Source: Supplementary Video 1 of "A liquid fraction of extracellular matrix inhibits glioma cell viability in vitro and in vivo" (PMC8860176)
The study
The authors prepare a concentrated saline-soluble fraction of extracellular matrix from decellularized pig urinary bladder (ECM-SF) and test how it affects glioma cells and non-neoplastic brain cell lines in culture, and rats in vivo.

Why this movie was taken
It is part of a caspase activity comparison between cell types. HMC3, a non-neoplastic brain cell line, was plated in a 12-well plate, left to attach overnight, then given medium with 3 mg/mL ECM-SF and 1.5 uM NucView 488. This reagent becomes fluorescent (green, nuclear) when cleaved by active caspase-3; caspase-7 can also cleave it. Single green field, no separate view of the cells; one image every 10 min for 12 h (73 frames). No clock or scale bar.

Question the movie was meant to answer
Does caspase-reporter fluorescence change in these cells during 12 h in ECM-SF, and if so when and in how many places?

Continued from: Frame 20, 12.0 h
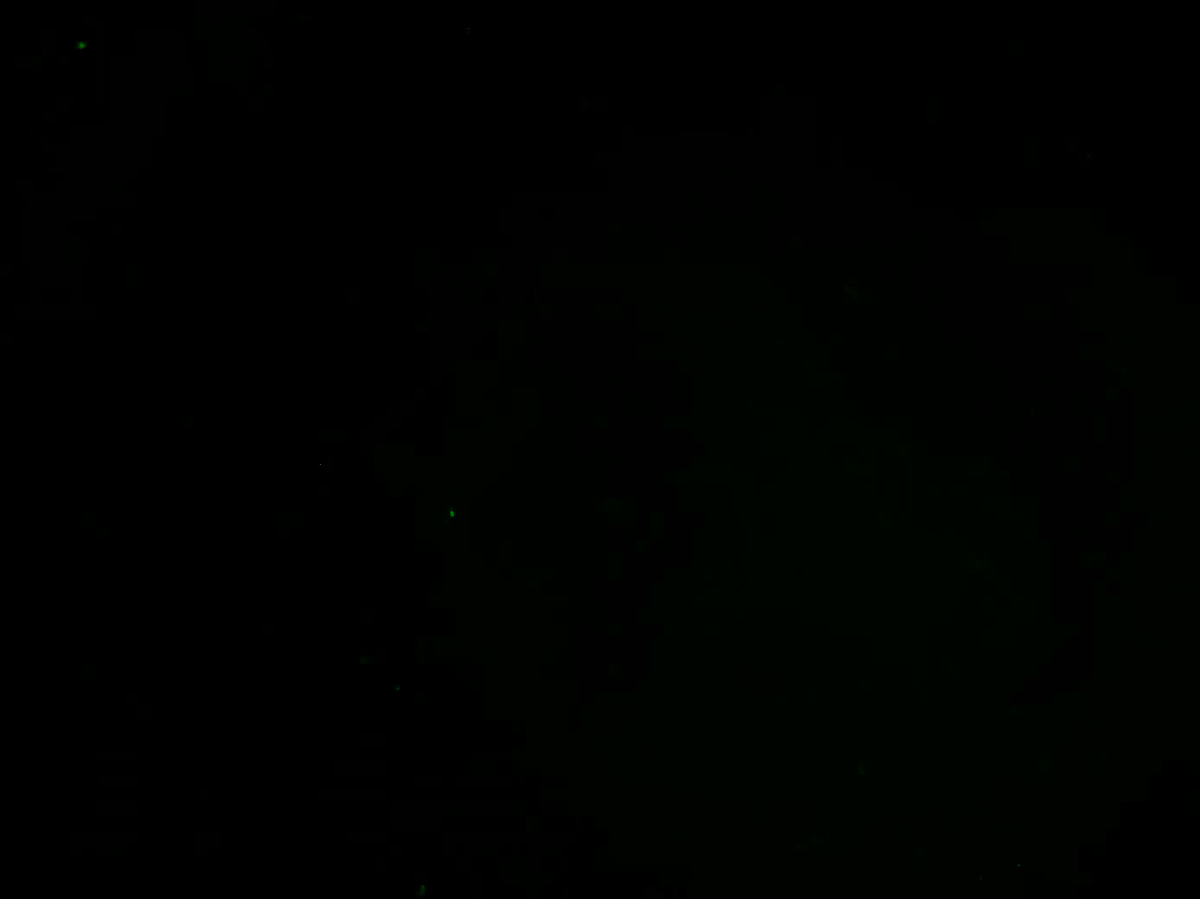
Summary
The cells, probably 1119 primary glioma cells, normally hold caspase-3 and caspase-7 as inactive proenzymes. Death-receptor or mitochondrial signals can activate them. Active enzyme then cuts the DEVD tether on NucView, freeing dye that binds DNA and lights the nucleus.

For the first three hours in ECM-SF the cells show no clear activation. A handful of weak specks is present from the start, probably debris or remains of earlier deaths, under a haze that fades away by about 4 h. The study's other two recordings show a similar early fall, so it does not report these cells. The first nucleus is a faint streak at 3.2 h and unmistakable by 3.7 h, and a second follows between 4.3 and 5 h. From about 7 h, scattered cells light up one after another: about nine nuclei are lit at 8.2 h and about twenty at 12 h. Most brighten over one to two hours and stay lit. Such staggered, separate onsets fit cells that take different times to reach executioner activation. At 1.2, 3.0, 4.2 and 4.8 h signals vanish for single frames and then return, which is an imaging fault.

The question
Yes. Caspase-reporter fluorescence rises from no clear new nucleus in the first three hours to about twenty separate places at 12 h. Two are lit by 6 h, and most of the rest start between about 7 and 11 h. The recording that best fits HMC3 never shows more than three nucleus-sized signals by the same count, whereas the one that best fits 0319 starts within the first hour and reaches about three hundred. These cells are therefore intermediate, with a longer delay than 0319. The same laboratory reported in an earlier abstract that most primary glioma cells, but not two non-neoplastic lines, underwent apoptosis within 12 h of a similar extract [PMC6799788].

This movie cannot give the fraction dying, because unlit cells are invisible. With no untreated glioma well it cannot prove that ECM-SF is the cause, and it cannot tell the caspase-8 route from the mitochondrial one. The match of file to cell type rests on the three recordings' brightness and order.

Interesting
1. Living cells probably carry two of the old specks. The central speck travels two to three nuclear widths between 1.3 and 6.5 h while the corner speck hardly moves. From about 8.2 h a nucleus lights up right beside it and the two stay together. A fainter speck also shifts just before a nucleus lights beside it at about 8.7 h. Attached or engulfed debris would explain both. Confidence is moderate, because the cell bodies are unseen. Phase contrast with membrane and lysosome dyes would test this.

2. The first lit nucleus dims strongly between 4.3 and 5.0 h while the corner speck keeps its brightness, then recovers by 6 h as a bright hook within a fainter disc. The cell may round up out of focus while its chromatin condenses at the nuclear edge. Small lit bodies appear beside it from about 9.3 h and could be apoptotic fragments or neighbouring cells. Confidence is low to moderate. Confocal stacks with a nuclear stain would decide.

3. One nucleus that lights at about 7.7 h fades from 10.0 h and is gone by 11.0 h while others nearby stay bright. Its cell may have detached, or its DNA may have broken down or leaked out. Confidence is low. Phase contrast and a membrane-permeability dye would separate these.

